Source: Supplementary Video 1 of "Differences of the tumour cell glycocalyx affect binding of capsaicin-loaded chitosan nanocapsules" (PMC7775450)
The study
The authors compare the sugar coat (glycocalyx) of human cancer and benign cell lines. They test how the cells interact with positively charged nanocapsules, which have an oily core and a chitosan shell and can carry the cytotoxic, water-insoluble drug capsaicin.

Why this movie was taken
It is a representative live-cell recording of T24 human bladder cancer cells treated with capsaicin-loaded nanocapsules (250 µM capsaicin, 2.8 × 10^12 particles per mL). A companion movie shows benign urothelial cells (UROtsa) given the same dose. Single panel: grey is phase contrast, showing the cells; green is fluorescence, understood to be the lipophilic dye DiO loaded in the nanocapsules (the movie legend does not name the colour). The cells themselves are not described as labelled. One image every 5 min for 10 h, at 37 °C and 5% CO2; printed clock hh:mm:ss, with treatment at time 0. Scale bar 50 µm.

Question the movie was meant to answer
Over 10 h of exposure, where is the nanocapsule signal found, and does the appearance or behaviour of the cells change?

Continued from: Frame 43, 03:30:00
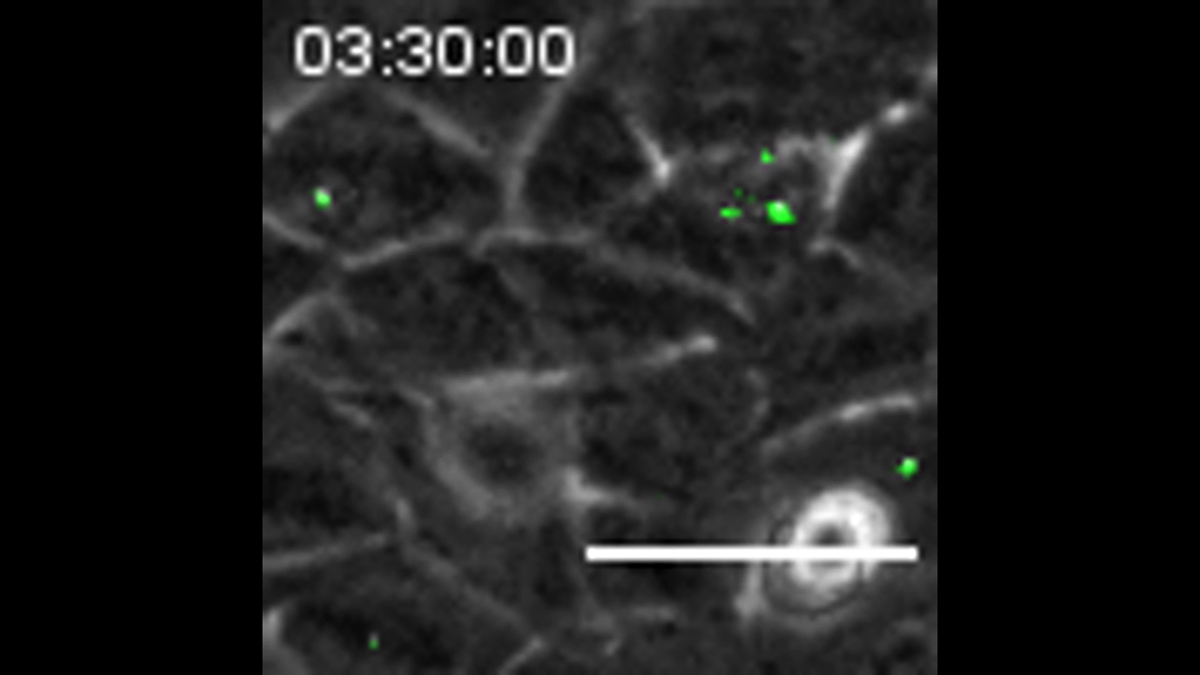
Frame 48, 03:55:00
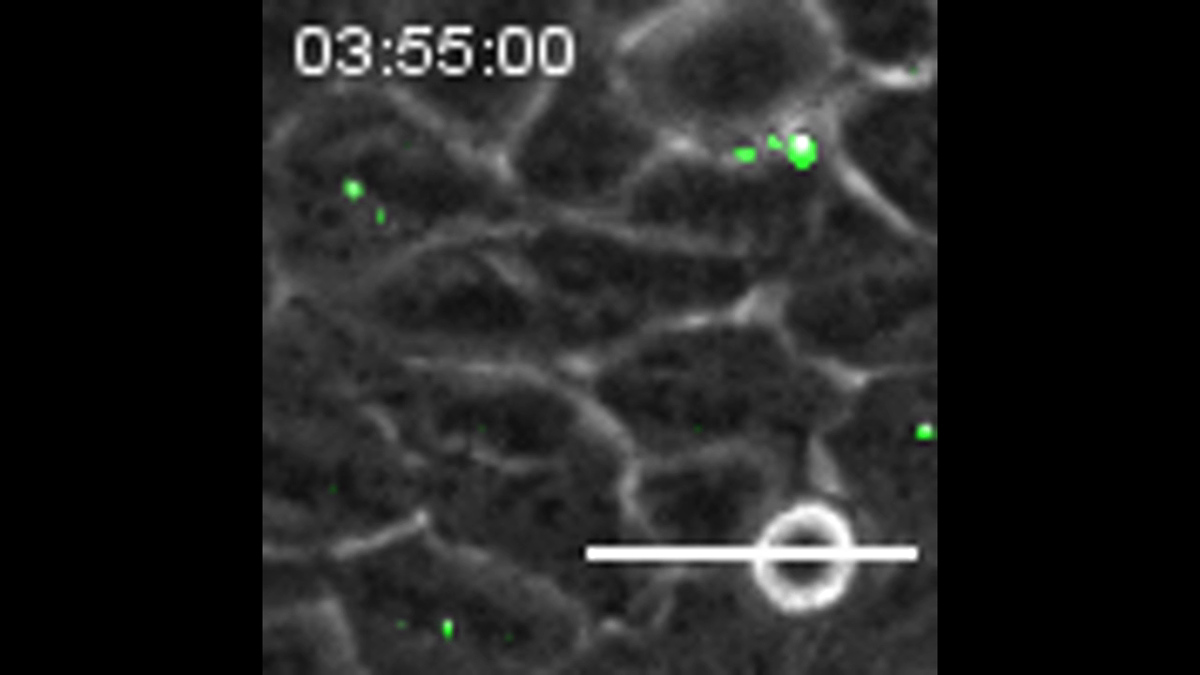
The T24 cells are concentrating capsule cargo into fewer, larger deposits while newborn cells rejoin the sheet. In the upper daughter, scattered DiO puncta draw together by 03:35 and form one dominant cluster by 03:40, which then lies against the border with the cell above. Its phase-bright core suggests densely packed material, perhaps oily cores in fused endosomes or lysosomes gathered by dynein; capsules aggregating on the surface and swept along by membrane flow remain possible. With that border shifting, I cannot be sure which cell now holds it.

The left-hand cell shows a second punctum from 03:45, and the lower-left cell's punctum strengthens, so retention extends beyond recently divided cells.

The first division's lagging sister loses its halo and joins the sheet. At the lower edge, one daughter flattens beyond recognition by 03:35 while its sister stays a smooth sphere. The cell above the cluster gains a thick, bright margin by 03:55, perhaps early rounding. Bright wedges appear at cell corners, probably lifted margins or small gaps, but no cell blebs or detaches.

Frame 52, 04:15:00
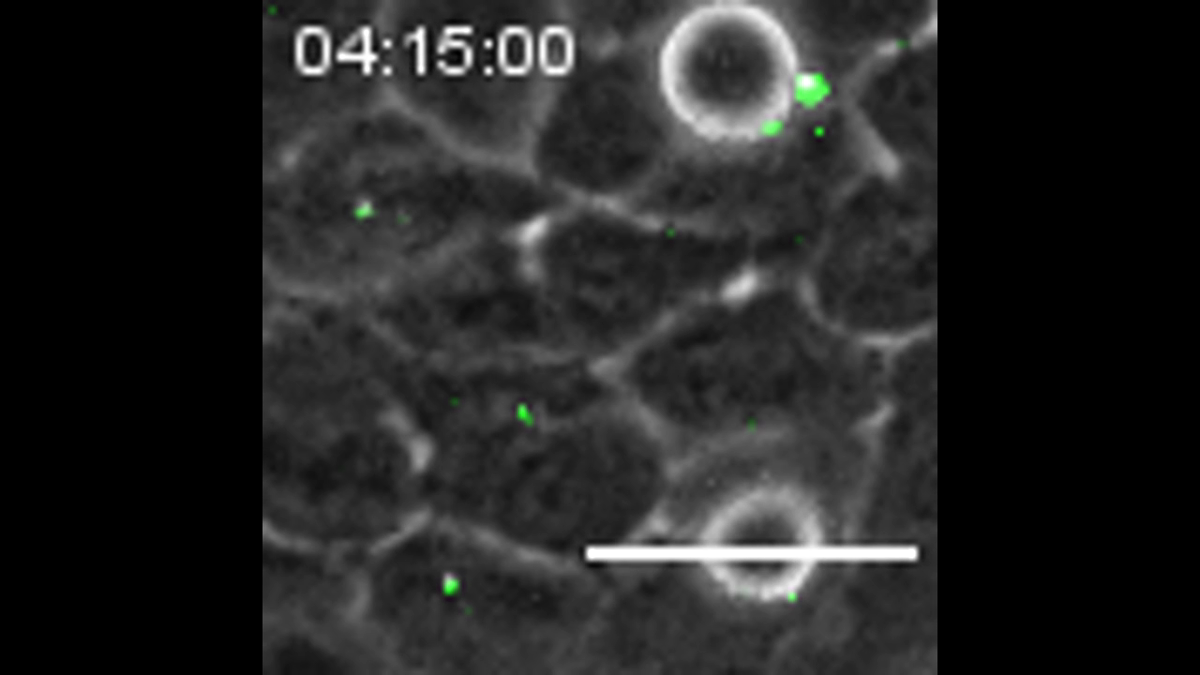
The T24 cell above the DiO cluster rounds up, confirming the early rounding suspected at 03:55. Its thick margin draws in by 04:00, and by 04:05 it is a bright, smooth sphere without blebs. Cortical actomyosin tension and mitotic swelling probably drive this, as in the three confirmed divisions, but no furrow is visible and toxic retraction remains possible.

The rounding sorts the capsule cargo. Smaller puncta stay on the sphere's rim, whereas the large cluster follows the retreating margin yet ends just outside it. That argues against the cluster lying deep within this cell: it may be held on its surface or retraction fibres, or sit in a neighbour filling the vacated space.

The lower daughter's halo softens inside a broad skirt by 04:15, probably re-spreading about 70 minutes after cleavage, with a DiO punctum persisting at its rim. A lower central cell gains a strengthening punctum from 04:05, so association is spreading without overt injury. The wedge beside the central cells narrows into a bright knot as neighbours close it.

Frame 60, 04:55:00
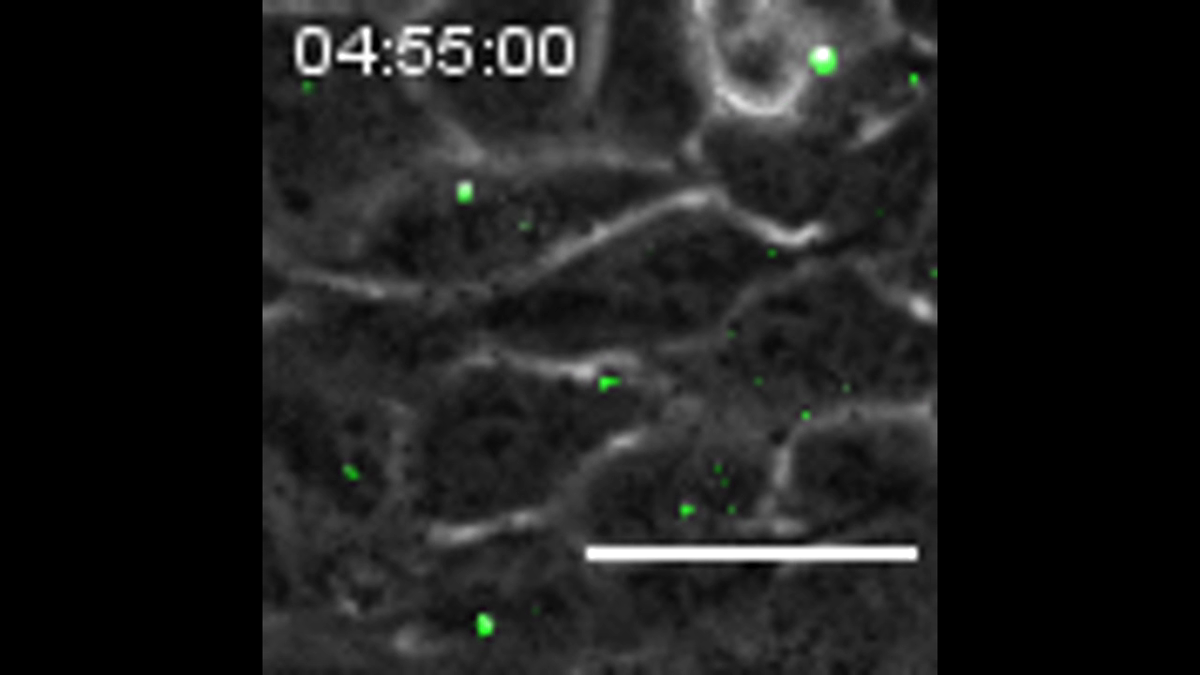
The upper T24 cell completes the fourth division in this field, so its rounding was mitotic and not toxic retraction. It stays a sphere through 04:30, becomes oval at 04:35 and is two daughters by 04:40, about 35 minutes after fully rounding. By 04:55 the visible daughter has a broader, uneven margin, probably early re-spreading. The large DiO cluster remains beside it throughout cleavage, favouring attachment to this cell's surface or retraction fibres, although a neighbour could still hold it. A smaller rim punctum goes with the same daughter at 04:40, then is lost from view.

The lower daughter flattens within about ten minutes once its halo softens. Its DiO puncta, previously at the rim, now lie within its outline, as expected if surface capsules spread with the membrane or were endocytosed.

Part of the sheet is sliding, and each cell carries its cargo along. The left-hand cell's paired puncta travel about 15 µm and the lower central cell's punctum about 13 µm in nearly the same direction, while the lower-left deposit moves 8 µm and the large cluster only 4 to 5 µm. Neighbours moving together fit this better than one cell migrating alone. Borders lengthen and realign, and no cell clearly blebs or detaches.

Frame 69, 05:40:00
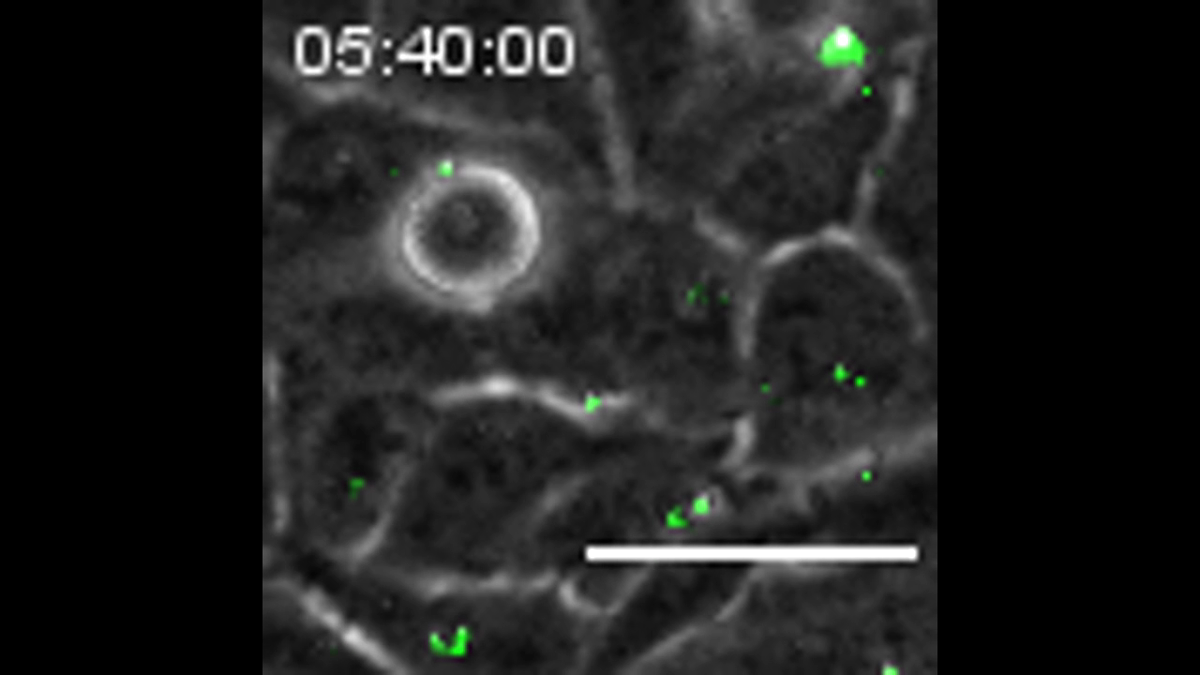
The left-hand T24 cell, which had been sliding along with its capsule cargo, now rounds up. Its long outline shortens into a blunt, thick-edged polygon between 05:10 and 05:25, and by 05:40 it is a smooth sphere about 20 µm across, without blebs. Mitotic rounding is likely after four confirmed divisions, but no furrow is visible yet, so toxic retraction stays open. Its DiO punctum sits at the sphere's rim, suggesting a surface or cortical position, though a vesicle just beneath the membrane would look the same. Neighbours fill the vacated space without leaving a visible gap.

The upper daughter loses its halo by 05:10, only about 30 minutes after cleavage, so re-adhesion still works. The large cluster beside it loosens and broadens by roughly a third by 05:30. It may be gathering capsules, but a packed aggregate stretched by the spreading cell would look the same. The lower daughter of the third division, now flat, gathers several stronger puncta in a row, so a cell that has just divided keeps accumulating cargo. The lower-left cell's deposit spreads into a crescent by 05:40; endosomes clustering beside the nucleus could explain this, but surface aggregates remain possible. Loaded cells show no overt injury.

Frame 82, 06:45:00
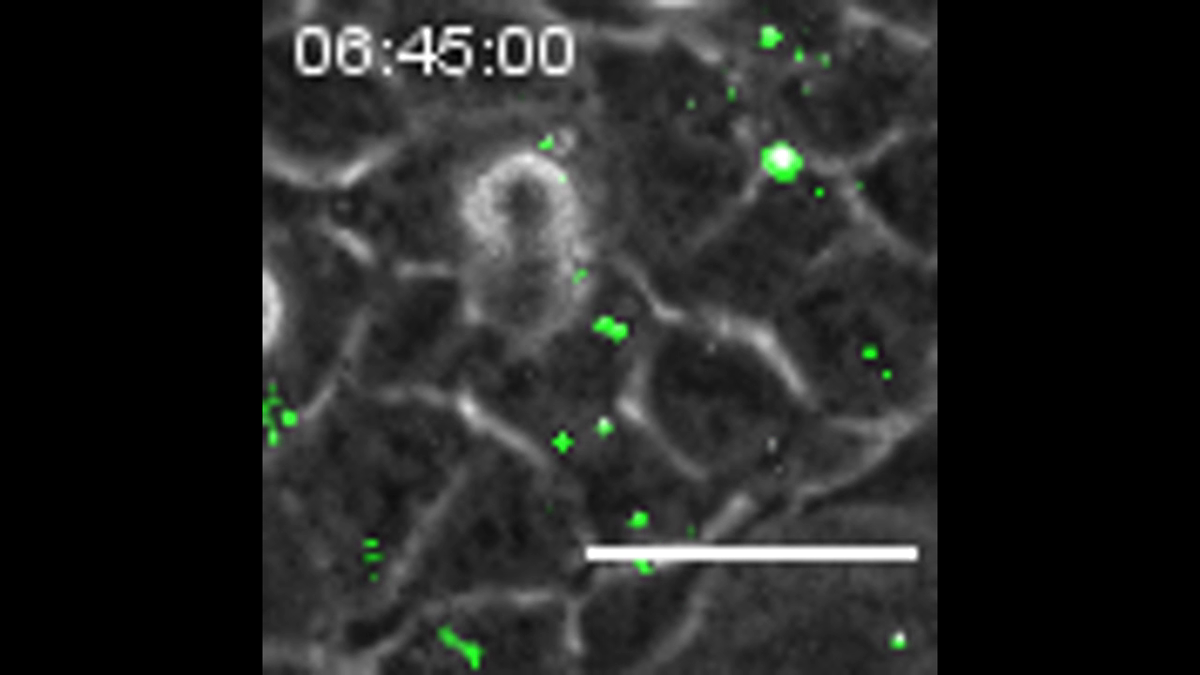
The left-hand T24 cell divides, the fifth confirmed division here, so its rounding was mitotic. It holds a smooth sphere until about 06:00, becomes slightly oval by 06:10 and clearly so by 06:15, and by 06:20 a deep waist separates two daughters. The upper one is ragged and angular from 06:25 to 06:40, probably transient cortical activity after cytokinesis. They press together again by 06:45, the lower one broad and dim, probably re-spreading, while its sister keeps a thick, bright margin.

The capsule cargo stays at this cell's periphery. DiO puncta ride the sphere's rim, then lie along the upper daughter and beside the cleft, suggesting surface or cortical material that division shares unequally.

The large cluster compacts and travels nearly 20 µm as borders rearrange, ending at a junction between cells; its owner remains unclear. The central cell's faint puncta become a bright pair, and more appear in the upper cells, so association is spreading. The lower-left crescent reshapes into a line, weakening my perinuclear reading. Another round cell appears at the left margin. No sustained blebbing or detachment accompanies this loading.

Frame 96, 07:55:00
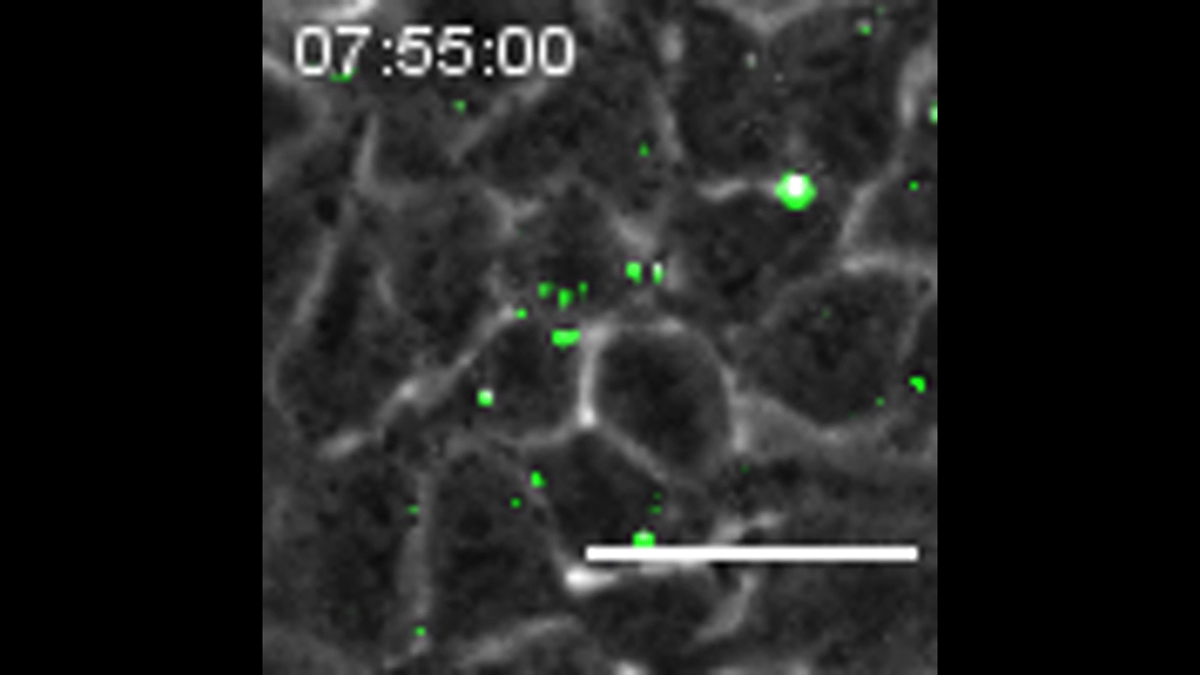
The upper daughter of the fifth division completes its mitotic exit and rejoins the sheet, spreading its capsule cargo as it flattens. Its halo weakens by 07:10, a broad, faint skirt surrounds it by 07:20, and by 07:30 it is flat, about 70 minutes after cleavage. Several DiO puncta now lie within its outline, then shift and regroup, ending as small spots plus a pair near its right side. Cargo carried outward with the membrane or moved in endosomes would both fit; refocusing as the cell lowers may also make puncta easier to see.

The large cluster stays on or within about 2 µm of one cell border even as that border swings, favouring junctional or surface attachment over a perinuclear position. The cell below the daughters keeps its bright pair near one corner throughout. Beside it, a neighbour contracts into a compact, domed polygon, perhaps squeezed or beginning to round. A pale, granule-free area opens to that cell's right from 07:15; it is as pale against the cells as the cell-free gaps seen at the start, so a small gap is likely, though a thin lamella could look similar. Still, no cell blebs or detaches.

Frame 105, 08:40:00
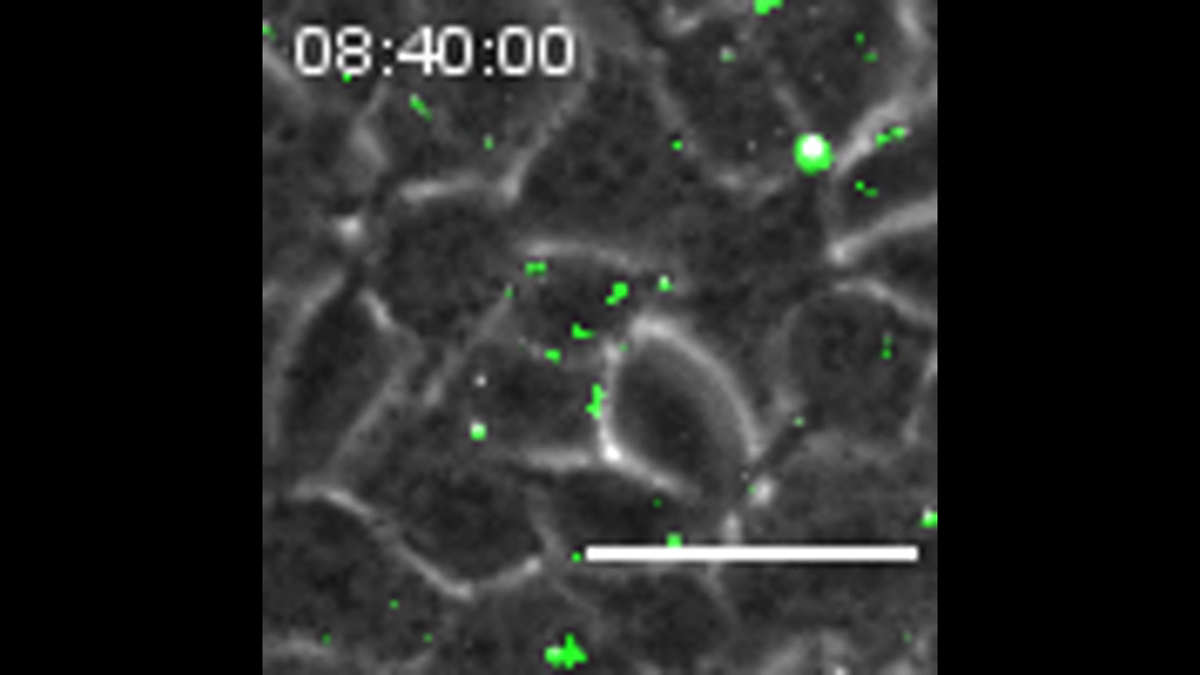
The T24 sheet keeps exchanging contacts, and the domed cell is drawing in without yet becoming round. Its margin thickens by 08:10, a corner draws to a point by 08:30, and by 08:40 it is almond-shaped with one bright, curved flank. The thickening margin and dark, even interior resemble the start of mitotic rounding in the upper cell earlier, but 45 minutes have passed with no sphere or furrow, so squeezing or partial lifting by neighbours remains possible. The pale area beside it is gone by 08:20, so a small gap closed or a lamella was covered. The lower-left neighbour bulges into a smooth curve by 08:30, then becomes angular again, so tension is shifting without visible tearing.

Capsule cargo moves with these borders. From 08:20 to 08:30, DiO puncta line up near the domed cell's upper edge, then scatter; the nearest deposit slides down and stretches along its contact, favouring surface or cortical material, though endosomes remain possible. The large cluster stays at a junction. Another irregular cluster enters the lower field from 08:10, probably carried in from outside. No cell blebs or detaches.

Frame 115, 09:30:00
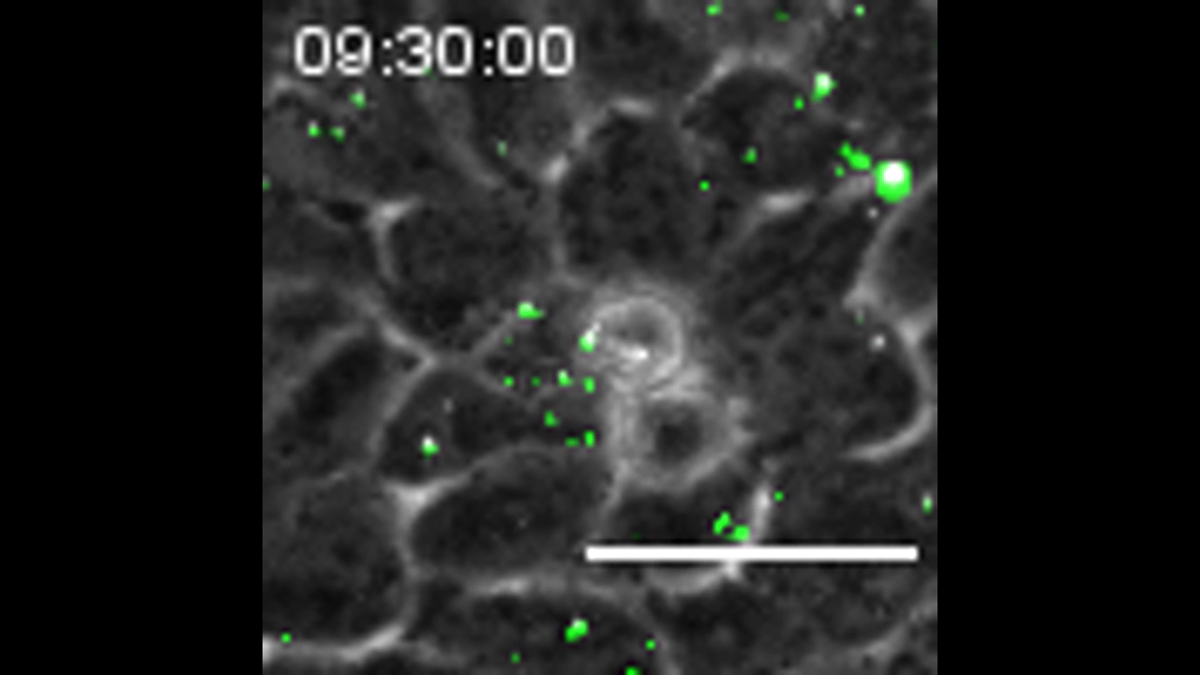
The domed T24 cell enters mitosis and divides. By 08:50 it has drawn into a smooth sphere about 18 µm across, as cortical tension and swelling would produce. It holds that shape through 09:20, and by 09:30 two daughters sit in its place: the sixth confirmed division. The 30 to 40 minutes spent round matches earlier divisions, so the spindle checkpoint is still being satisfied after more than nine hours of exposure. The lower daughter's broad, uneven margin may be early re-spreading or cortical activity left from cytokinesis.

The rounding also separates ownership of capsule cargo. Most nearby DiO puncta stay outside the sphere as it pulls in, so they probably belong to the left neighbour or to retraction fibres; only one lies against a daughter at 09:30. The large cluster drifts roughly 12 µm with its border, and smaller deposits gather beside it. Neighbours remain attached, without overt death.

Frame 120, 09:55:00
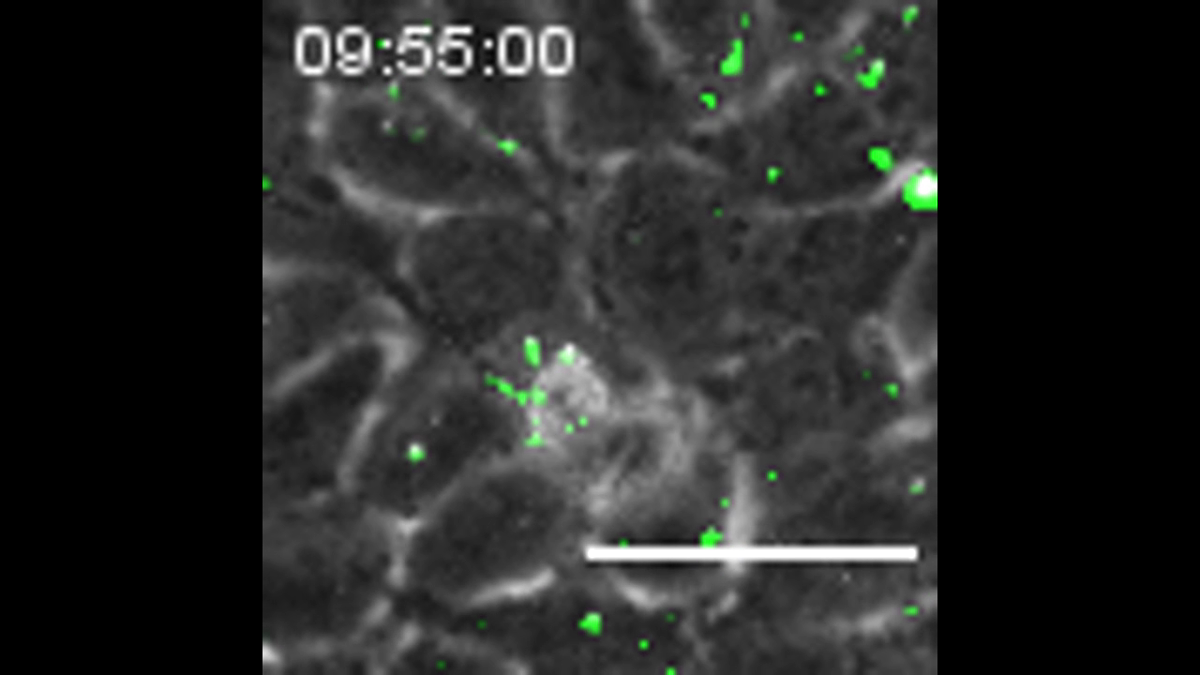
The daughters of the sixth division are leaving mitosis unequally, as in earlier pairs. The lower one loses its crisp outline from 09:45 and by 09:55 is a broad, dim cell with streaked margins, probably lamellae spreading as cortical tension falls and adhesions rebuild. Its sister stays compact and shifts about 13 µm toward the left neighbour. Its surface changes in bouts: uneven, with bright folds, through 09:40, a smoother ring at 09:45 to 09:50, then granular again at 09:55. Such on-and-off roughness fits cortical activity or ruffling after cytokinesis, as in daughters of the second and fifth divisions, though blebbing cannot be excluded at this resolution.

That shift brings the compact daughter among the neighbour's DiO puncta. By 09:50 several overlie it and others form a line reaching its edge, perhaps along a retraction fibre or shared border, so my assignment of most puncta to the neighbour is less secure. More deposits gather among the upper cells. Near ten hours, capsule signal remains discrete puncta and clusters, still unresolved between surface and endosomes, in a sheet that keeps dividing without overt death.

